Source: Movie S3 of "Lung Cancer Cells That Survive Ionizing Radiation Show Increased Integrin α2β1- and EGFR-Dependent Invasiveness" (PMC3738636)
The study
The authors compare a subclone of human lung adenocarcinoma A549 cells with cells derived from it that survived 10 Gy of ionizing radiation ("IR cells"), and test what integrins, EGFR and downstream signalling do in their shape and movement in collagen type I gel.

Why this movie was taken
It tests integrin α2β1, a collagen receptor, with the function-blocking antibody BHA2.1 (400 ng/mL in the text). Only IR cells are shown, sandwiched between two collagen gel layers ("gel-sand") so that they move in about one plane. Single-panel phase contrast, no fluorescent marker. Per the caption: about 8 h untreated, then 6 h with BHA2.1, then 18 h after washing out with fresh medium. Methods give one image per 5 min; 1 s of video is 75 min of real time. Screen width 650 µm. No clock or treatment label is visible in the first and last frames, so the exact switch frames are unsure; many frames are duplicates.

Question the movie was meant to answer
Does blocking integrin α2β1 change the shape or movement of these cells in collagen, and what do they do after the antibody is removed?

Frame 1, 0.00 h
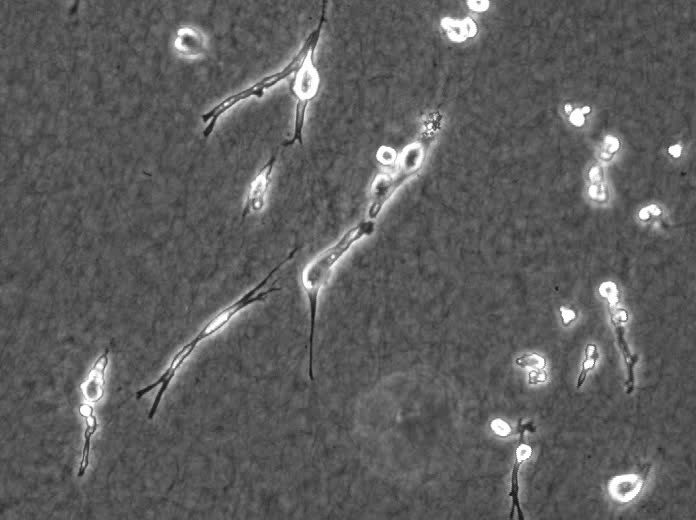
The IR cells are gripping the collagen and stretching along it, as expected in the untreated phase. These A549 descendants lie between two gel layers, so fibrils touch them above and below. Integrin α2β1 binds fibrillar collagen outside the cell and couples through talin and related adaptors to actin inside. In other mesenchymal cells, actin polymerisation extends the protrusion, new integrin bonds hold its tip, and actomyosin pulls against those anchors to bring the body forward and release the rear. BHA2.1 should take away the α2β1 bonds, and washout then tests whether the cells can rebuild them. If other receptors carry enough load, shape should hold.

At this moment several cells are strongly polarised. One spindle spans roughly 200 µm and forks at both ends, its thin tips probably exploring separate fibril paths; another sends a long, tapering process away from its body, which could be either a leading extension or an unreleased tail. A branched cell near the top keeps a rounded body between its arms. The population is mixed: many small, rounded, highly refractile bodies and clusters touch the gel with few or no arms, and could be weakly attached, dividing, dying or fragmented cells; one view cannot tell these apart. Nor can it show direction of travel or which cells are motile.

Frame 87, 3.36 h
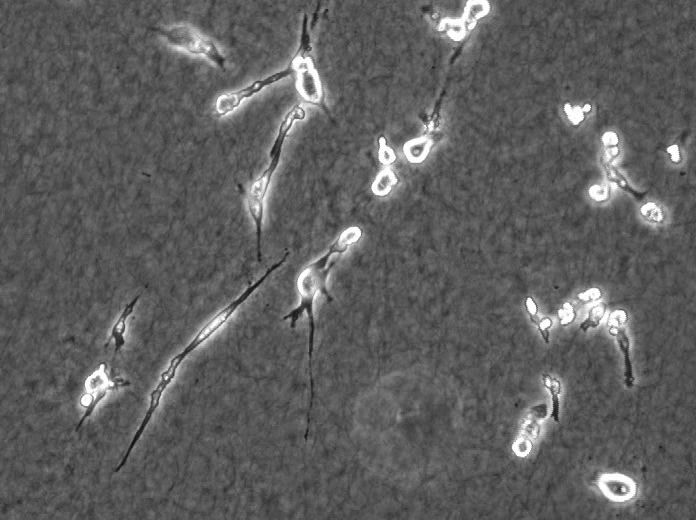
Still in the presumed untreated phase, the IR cells keep remodelling their grip on collagen: they build new adhesions at some tips while letting others go. The long spindle steadily advances its lower end by roughly 60 µm and resolves its fork into one tip, while its upper end barely moves. It therefore stretches to about 260 µm, presumably with actin-driven growth outpacing contraction. The tapering process also grows by over 50 µm while its body stays put, so it is an extension rather than an unreleased tail; that cell's opposite end withdraws early. Late on, the branched cell's side arm shortens to a rounded end, probably as adhesions fail under actomyosin tension.

Several small refractile bodies extend arms and travel, so a compact, bright outline here does not mark a dying cell. One becomes Y-shaped, thins to a thread and separates into two parts, the lower then bearing its own protrusion. These may be parting cells, late division or motile fragments; phase contrast cannot decide.

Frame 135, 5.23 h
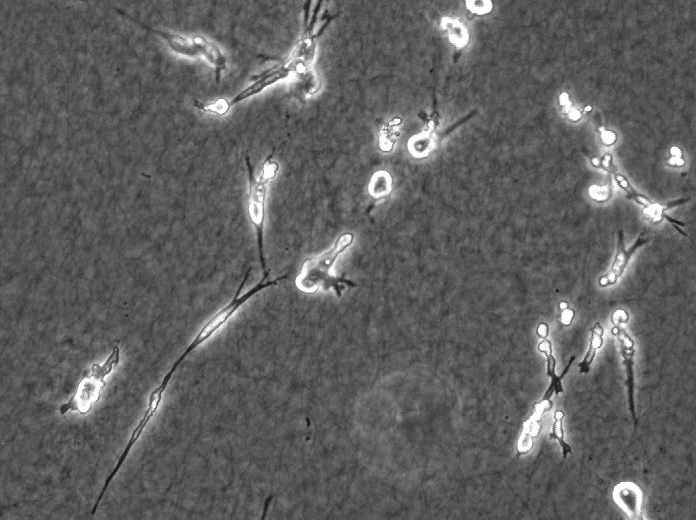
The IR cells keep cycling through extension, anchorage and release in what should still be untreated gel, and release now shows most clearly. The central cell's long process thins to a thread while its body rounds by 4.3 h. The thread then vanishes, leaving a remnant in the gel near its former tip. That tip probably held collagen more firmly than the thinned shaft could transmit tension, so an extension I treated as progress failed; the cell then sprouts arms on another side. The long spindle still advances its lower end, by about 45 µm, while its upper end branches next to a neighbour.

A small cell on the right completes a fuller migration step: it sends a process out by 4.3 h, then its body follows and leaves the cluster. The branched cell's side arm puts out a new tip, so its earlier rounding was not permanent. One small refractile cell, which had just raised a splayed process, withdraws it and breaks its outline into beads by 5.2 h. That could be transient blebbing after a sudden loss of grip or the start of death; either way it precedes the expected antibody addition.

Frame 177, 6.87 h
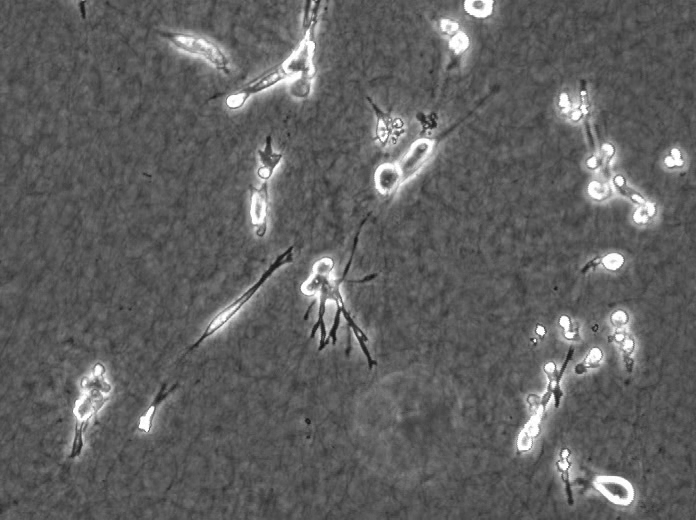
The IR cells are still remodelling their anchors, and here traction seems to outrun what long, thin shafts can carry. The spindle's advancing lower end lets go, recoiling about 90 µm by 6.05 h. Its midsection then thins until the connection fades, and by 6.9 h the lower part sprouts a fork toward the main body. That part therefore keeps a working actin machinery, whether it is a cell parting from another or a motile fragment.

The central cell turns its new arms into a branched fan, probably as many short-lived tips compete for fibrils without one winning. A forked cell on the right withdraws both arms, rounds by 6.05 h, then extends from another side by 6.6 h, so rounding can be a step in repolarisation. Below it, a stable 65 µm process collapses within about 16 min at the end. With other cells still extending, this does not look like a synchronous antibody response.

The beaded cell puts out a new process by 5.7 h while the beads remain beside it, so the beading was probably blebbing or shed material and the cell survived it.

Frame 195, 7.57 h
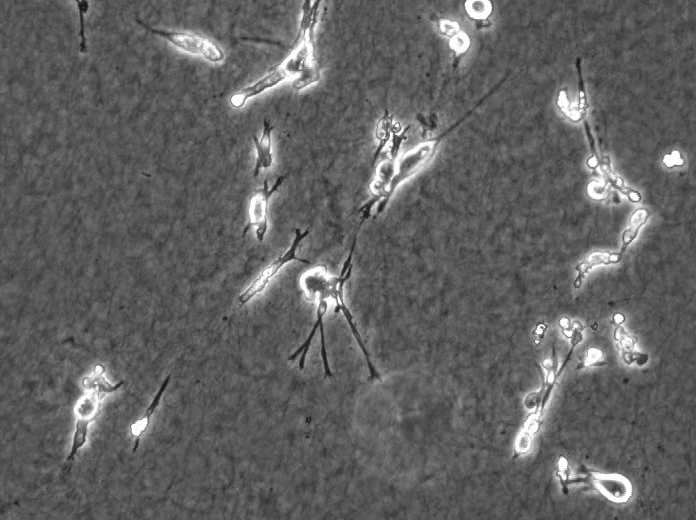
The IR cells are resolving many tentative contacts into fewer anchored arms, and the long spindle completes a step. Its main body snaps its tail forward about 60 µm, mostly between 7.0 and 7.1 h, then creeps on behind a forked tip that gains roughly 20 µm. This fast-then-slow order suggests stored actomyosin tension released once the thin link failed. The part left behind merges its fork into one process and later grows a small second one at its opposite end, so it still polarises alone.

I described the central cell's tips as having no winner; now it withdraws its side arm and thins its fan to a few longer arms, probably those whose adhesions best bear load. Its upper process thickens while the neighbouring pair sends short arms toward it, bringing them close to contact. On the right, two compact cells elongate and meet. Such widespread extension argues against effective α2β1 blockade yet, although the expected switch is near.

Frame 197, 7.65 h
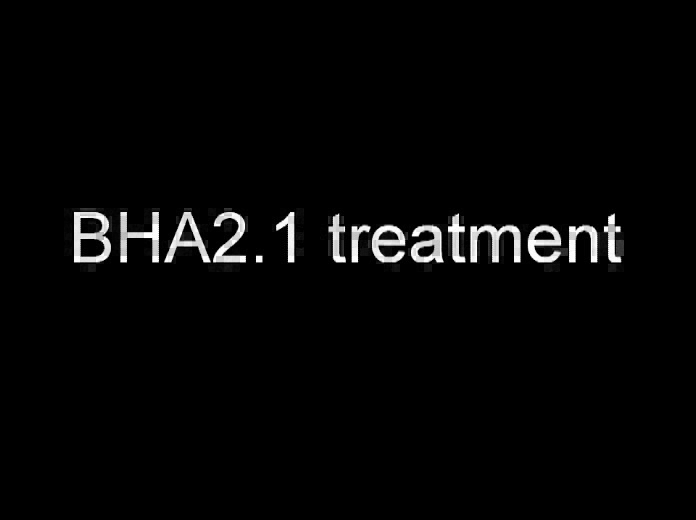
The IR cells now pass from the untreated phase into integrin α2β1 blockade: a "BHA2.1 treatment" title replaces the cells, so this interval shows no cell response. It does settle the timing I was unsure of. All the forking, arm collapse, recoil and rounding described so far was untreated behaviour, and single retractions after this point cannot by themselves be credited to the antibody.

The informative baseline is the last view of the cells, with the central cell braced on several long arms and the upper spindle holding a long, thin process. If α2β1 carries most of the collagen load, many cells should lose their arms together and fail to replace them. If other receptors share it, extension should continue. The response could be gradual, because the antibody must diffuse through gel and existing bonds probably have to turn over. The title also occupies movie time, so later time labels may not give exact exposure.

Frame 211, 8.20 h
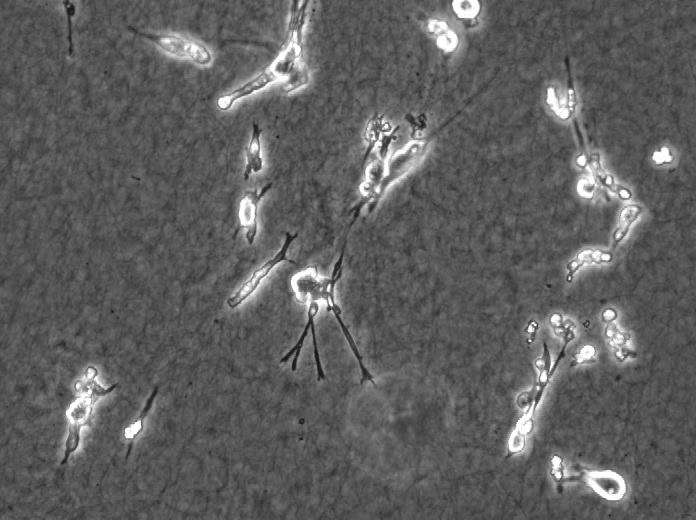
In this first view under the BHA2.1 label, the IR cells still hold the collagen exactly as they did before the title: nothing visible has yet responded. The central cell stands on several straight arms of about 60 to 80 µm, with splayed tips that presumably remain anchored. Its upper process still meets the neighbouring pair, and a long thread still runs from that pair into the gel. Small spindles nearby also remain elongated.

The match with the last untreated view is so close, arm by arm, that the two were probably taken only minutes apart, at or just after antibody addition. The half hour the title occupies is then not real exposure, and these surviving arms say nothing about whether α2β1 is dispensable. Bonds already formed may also outlast a block on new ones, so loss of existing arms and failure of new ones would both be informative.

The central cell's rounded, highly refractile body and the bright knob ending one arm of the branched upper cell were already there before treatment, so they belong to the untreated baseline and are not early loosening.

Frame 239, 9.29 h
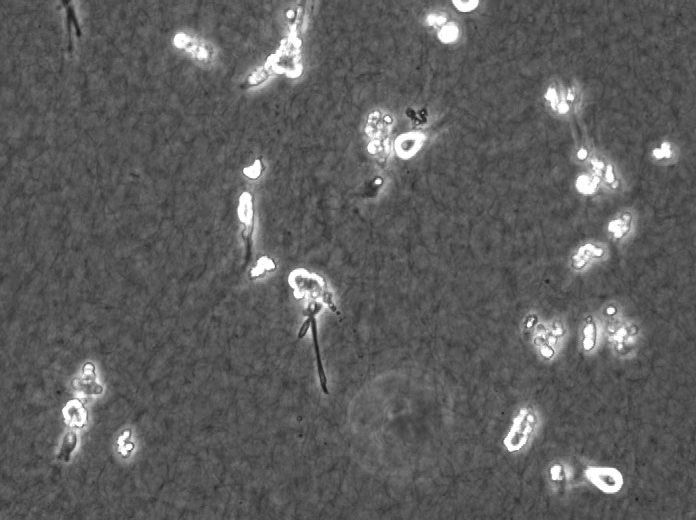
The IR cells now lose their grip on collagen almost together, as expected if α2β1 carries much of the load. Within one imaging step, by about 8.3 h, the central cell and neighbouring pair have lost the process linking them and the pair's long thread has all but gone; by about 8.7 h most small spindles and the elongated group at lower right have shortened into rounded or lobed, refractile bodies. Most of the collapse therefore takes less than half an hour. Bodies shift little while arms retract, so this is collapse rather than migration. Probably BHA2.1 stops bonds re-forming as old ones turn over, and actomyosin draws in the unanchored arms.

The block is incomplete or uneven. The central cell loses one of its last two long arms only after 9.1 h, while the other gains roughly 10 µm; a small cell nearby also extends its lower process by about 20 µm, and a cell at the upper left edge sends a new arm of some 30 µm into view beside its existing process. Other receptors or residual α2β1 may serve there. Disturbance from changing medium remains possible, so recovery after washout matters.

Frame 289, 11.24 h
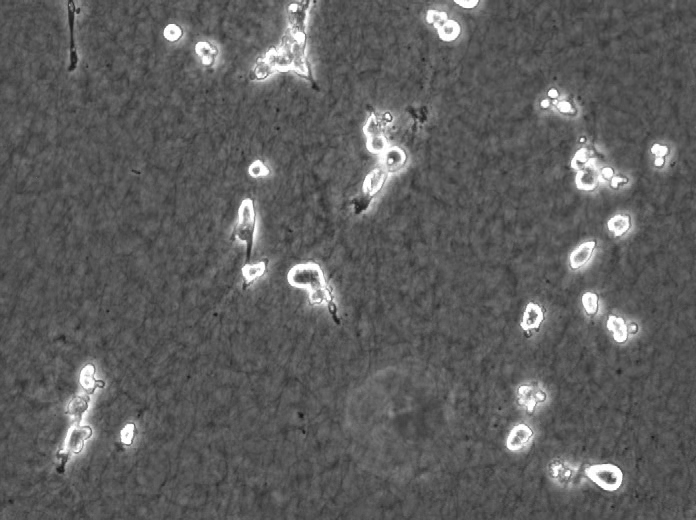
Integrin α2β1 blockade now holds the IR cells in a compact, weakly anchored state. The central cell's last long arm, roughly 75 µm, is lost between 9.6 and 9.95 h, so its earlier gain was only a delay. The paired cells at upper right also lose the thin strands between them by about 10.9 h.

The cells are probably not dying in large numbers: several lobed, blebbing bodies on the right smooth into ovals between about 9.9 and 11.2 h. Perhaps the cortex settles once the sudden imbalance between contraction and adhesion has eased.

Protrusion continues, but mostly as short processes. The central cell sends out a stubby new one by 10.9 h, and beside the upper central group an elongated body appears, with a dark, splayed tip. The branched upper cell keeps its shape and adds a tip. The cell at the upper left edge does more: its second arm grows to about 55 µm by 10.5 h and is gone by 10.9 h, while the first, after a brief pullback, begins to lengthen again. Actin assembly therefore probably still works; what most cells lack is durable collagen anchorage, with other receptors or residual α2β1 supporting the exceptions.

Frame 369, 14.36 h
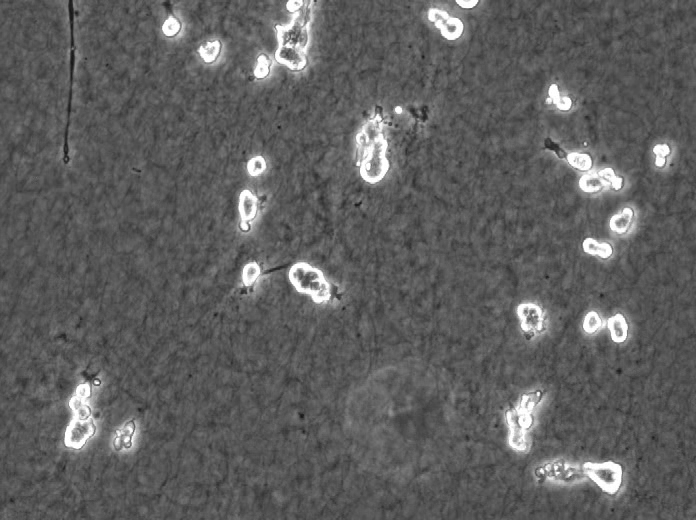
Integrin α2β1 blockade, presumably still in force since no washout label has appeared, leaves the IR cells able to start protrusions but rarely to keep them. The central cell's process lengthens until 13.3 h, then collapses by 13.5 h, within three or four imaging steps. Its small neighbour sends arms in successive directions, ending with a thread of about 25 µm that reaches the central cell. On the right, a clustered cell makes a brief process near 12.3 h, loses it, then makes a larger, splayed one by 13.85 h. Actin assembly evidently continues; collagen bonds probably fail before an arm can pull the body forward.

The branched upper cell was a delayed responder rather than a lasting exception: its side foot draws in by 13.85 h, leaving a small rounded body beside it. The upper central group also retracts its splayed tip and compacts by 12.3 h.

The upper left process is the strong exception, advancing steadily by about 85 µm. That cell probably uses other receptors or unblocked α2β1, so adhesion is not uniform across the population.

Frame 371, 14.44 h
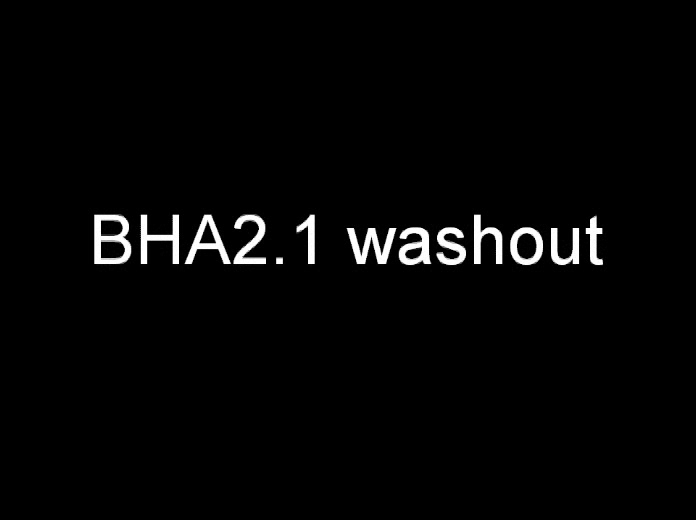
The IR cells now leave the integrin α2β1 blockade: a "BHA2.1 washout" title replaces them, so no cell response is visible here. It confirms that the compact, short-armed behaviour through 14.36 h all belonged to the antibody phase.

The baseline for recovery is that last view: most cells are rounded or lobed with at most short, splayed processes, the central cell and its small neighbour are joined by a thin thread, and the upper left process remains the long exception. If the block is reversible and the cells are viable, many should again build long arms that hold and pull bodies forward. Recovery may lag, because antibody must leave the gel and either dissociate from α2β1 or be bypassed by unblocked integrin newly delivered to the surface. Washing also repeats a medium change, so re-extension rather than another collapse would argue against handling as the cause of the earlier rounding. Persistent rounding could mean retained antibody or lasting damage.

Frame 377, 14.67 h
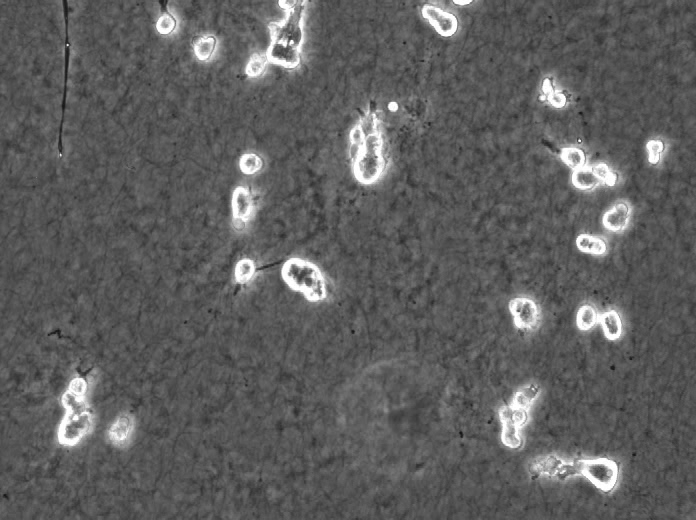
In this first view after washout, the IR cells remain in the compact state left by integrin α2β1 blockade: most bodies are still rounded or lobed, and there is no broad return of long arms. Antibody probably still occupies many receptors or lingers in the gel, and even freed α2β1 would need time to bind fibrils and build load-bearing adhesions.

The starting points for recovery are visible. A cell in the right-hand cluster and the upper central group bear short, dark, splayed processes, thin enough to suggest spreading on collagen, while the lower left cluster has a small forked tip. Similar attempts failed under antibody, so only their persistence and growth would indicate restored grip.

The thread joining the central cell to its small neighbour and the long upper left process survive the medium change. That weakly disfavours handling as the cause of the earlier collapse, although most cells had few arms left to lose.

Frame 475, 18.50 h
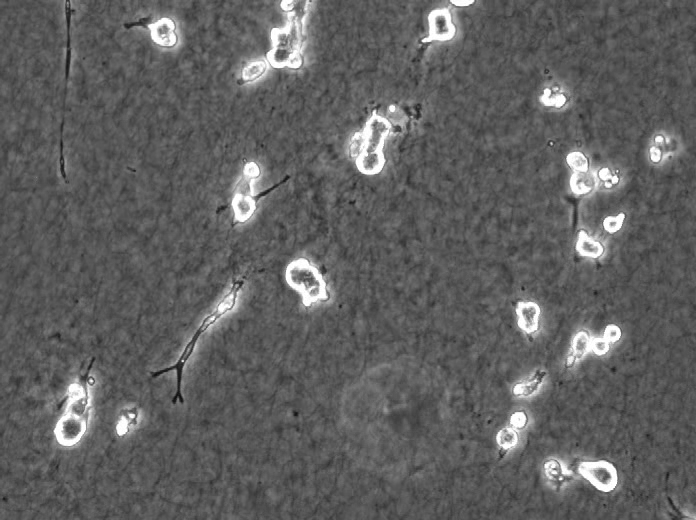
Washout lets the IR cells begin rebuilding their grip on collagen, but recovery is uneven. The central cell's small neighbour leads: it drops the thread joining them and sends out a splayed process about 55 µm long by 15.3 h. After a partial pullback near 16.6 h, the process regrows, and by 18.5 h the cell is a forked spindle about 125 µm long. Its refractile body flattens and begins to follow, so the arm now seems to carry load, probably through freed or newly delivered α2β1.

Elsewhere, a right-hand cell extends toward the cluster above and keeps that process through 18.5 h, while the paired cells above the central cell grow a 35 µm arm. The upper left process, which never stopped growing under antibody, gains roughly another 35 µm by 16.6 h. Other attempts fail: an upper cell's process reaches about 70 µm, then largely retracts by 17.9 h, and the central cell raises a broad upper process of about 20 µm near 16.3 h but withdraws it by 16.6 h and is compact again. Retained antibody or differing cell health could explain this.

Re-extension after a second medium change argues against handling alone as the cause of the earlier collapse, although the untreated level of elongation has not returned.

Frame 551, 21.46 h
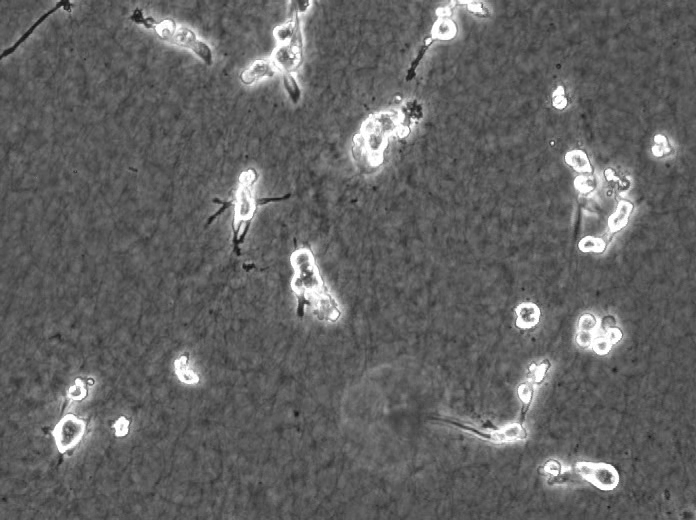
Collagen grip keeps recovering after washout, now across more of the IR cells, though bonds still often fail. The leading spindle does move: its rear lets go by 19.0 h, leaving a remnant in the gel, its fork resolves into one tip, and its body follows by roughly 70 µm. That is a working traction cycle, presumably using restored α2β1, yet the front arm is lost between 20.5 and 20.95 h and the cell compacts.

Other arms last longer. The pair above the central cell merges into one elongated outline braced on several arms of about 35 µm, a lower-right cell grows a process of about 75 µm that persists, and a rounded upper cell becomes a spindle with a splayed tip. The central cell makes two brief thin processes, then lengthens.

The upper left process, the exception under antibody, recoils by over 100 µm by 19.5 h and a new arm grows in another direction. Collapse is therefore not specific to blockade; what returned is the ability to replace lost arms.

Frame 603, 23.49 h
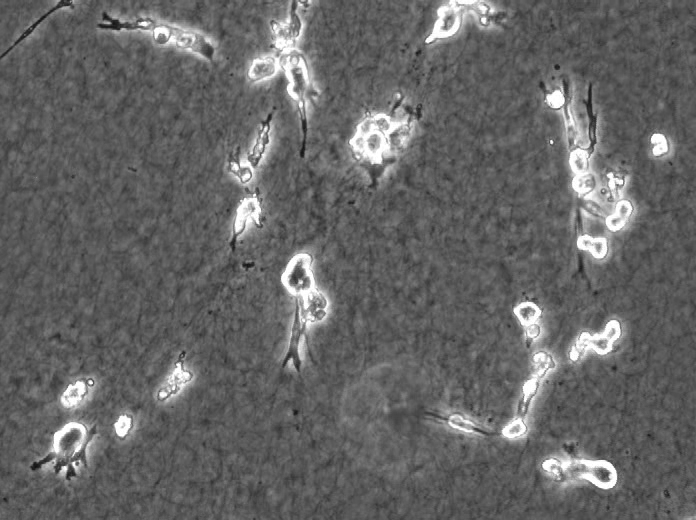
Recovery after washout now looks broader: more IR cells build collagen-anchored arms that persist, and some convert them into directed elongation. The pair above the central cell gives up its cross-shaped bracing. Its side arms vanish by 22.5 h as it stretches along one axis, then a gap opens by 23.1 h and the two bodies part, each with its own process, so the merger I described was temporary contact. Traction in opposite directions probably overcame their cell-cell adhesion.

The central cell, compact for most of the washout, grows a lower process to about 65 µm with a splayed tip, while its shorter upper one is withdrawn. From 22.1 h the right-hand cluster sends two processes upward, also reaching about 65 µm. At lower right, a body slides some 40 µm along the earlier long process, so that arm served as a path for movement.

Failures continue: the upper right spindle loses its long arm after 23.1 h. Restored α2β1 is the likely basis, though adaptation through other receptors remains possible.

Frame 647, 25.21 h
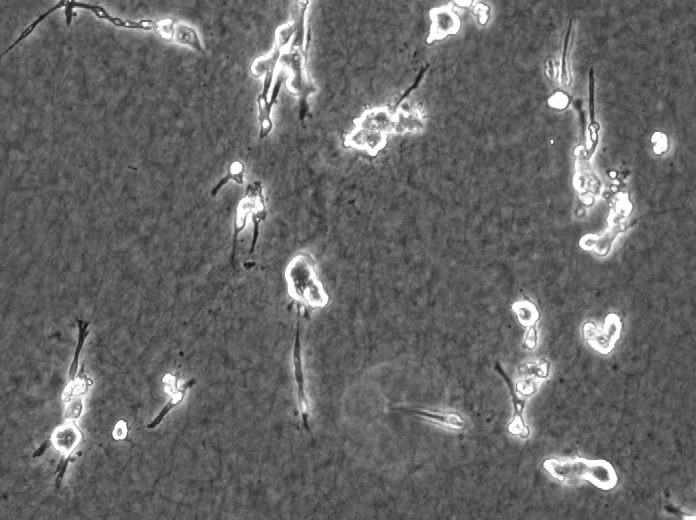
Recovery continues: more IR cells turn broad or branched protrusions into single collagen-anchored arms. The central cell resolves its forked lower process into one tip by 24.35 h and stretches it to about 115 µm, while its refractile body stays compact. Adhesion at the tip evidently holds, but traction has not yet brought the body forward. The clump to its upper right loses its shifting lower fan by 24.94 h while a straight upper arm grows to about 50 µm, so one contact outlasts the others for now; whether it bears load is not shown.

The upper of the recently parted cells divides its outline again by 23.77 h. One part moves up to meet the upper central group by 24.62 h; the other rounds, then sprouts an arm, so rounding was not death. Several lower-left cells also extend arms.

Grip still turns over: the group's long lower process shortens sharply by 24.08 h, and a small lower-left cell's side arms vanish after 24.94 h. Restored α2β1 remains the likely basis.

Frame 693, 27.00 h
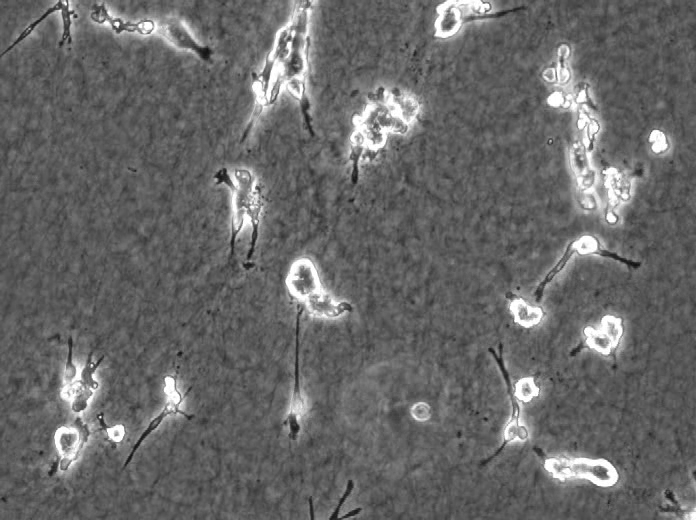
Recovery continues as rapid exchange of anchors rather than a return to stable elongation. The clearest gain is at the base of the right-hand cluster: a cell drops its first upward process, grows a forked lower arm by 26.1 h, separates from the cluster by 26.7 h, and ends braced between arms of about 65 and 55 µm, presumably with actin growth and restored α2β1 bonds supporting both.

The central cell's long process did not become a traction arm. Its shaft thins to a thread while material gathers at the far end, and the compact body sprouts a new lobe at its side from about 26.2 h; the tip probably still grips, but the shaft transmits little force. The clump's straight upper arm goes by about 26.1 h, and a lower one replaces it.

A lower-left cell extends its arm by some 45 µm, while the spindle right of the central cell's process retracts steadily to a round body. The upper left cell's beaded tail parts by 27.0 h as a dark tip forms at its front, suggesting rear release.

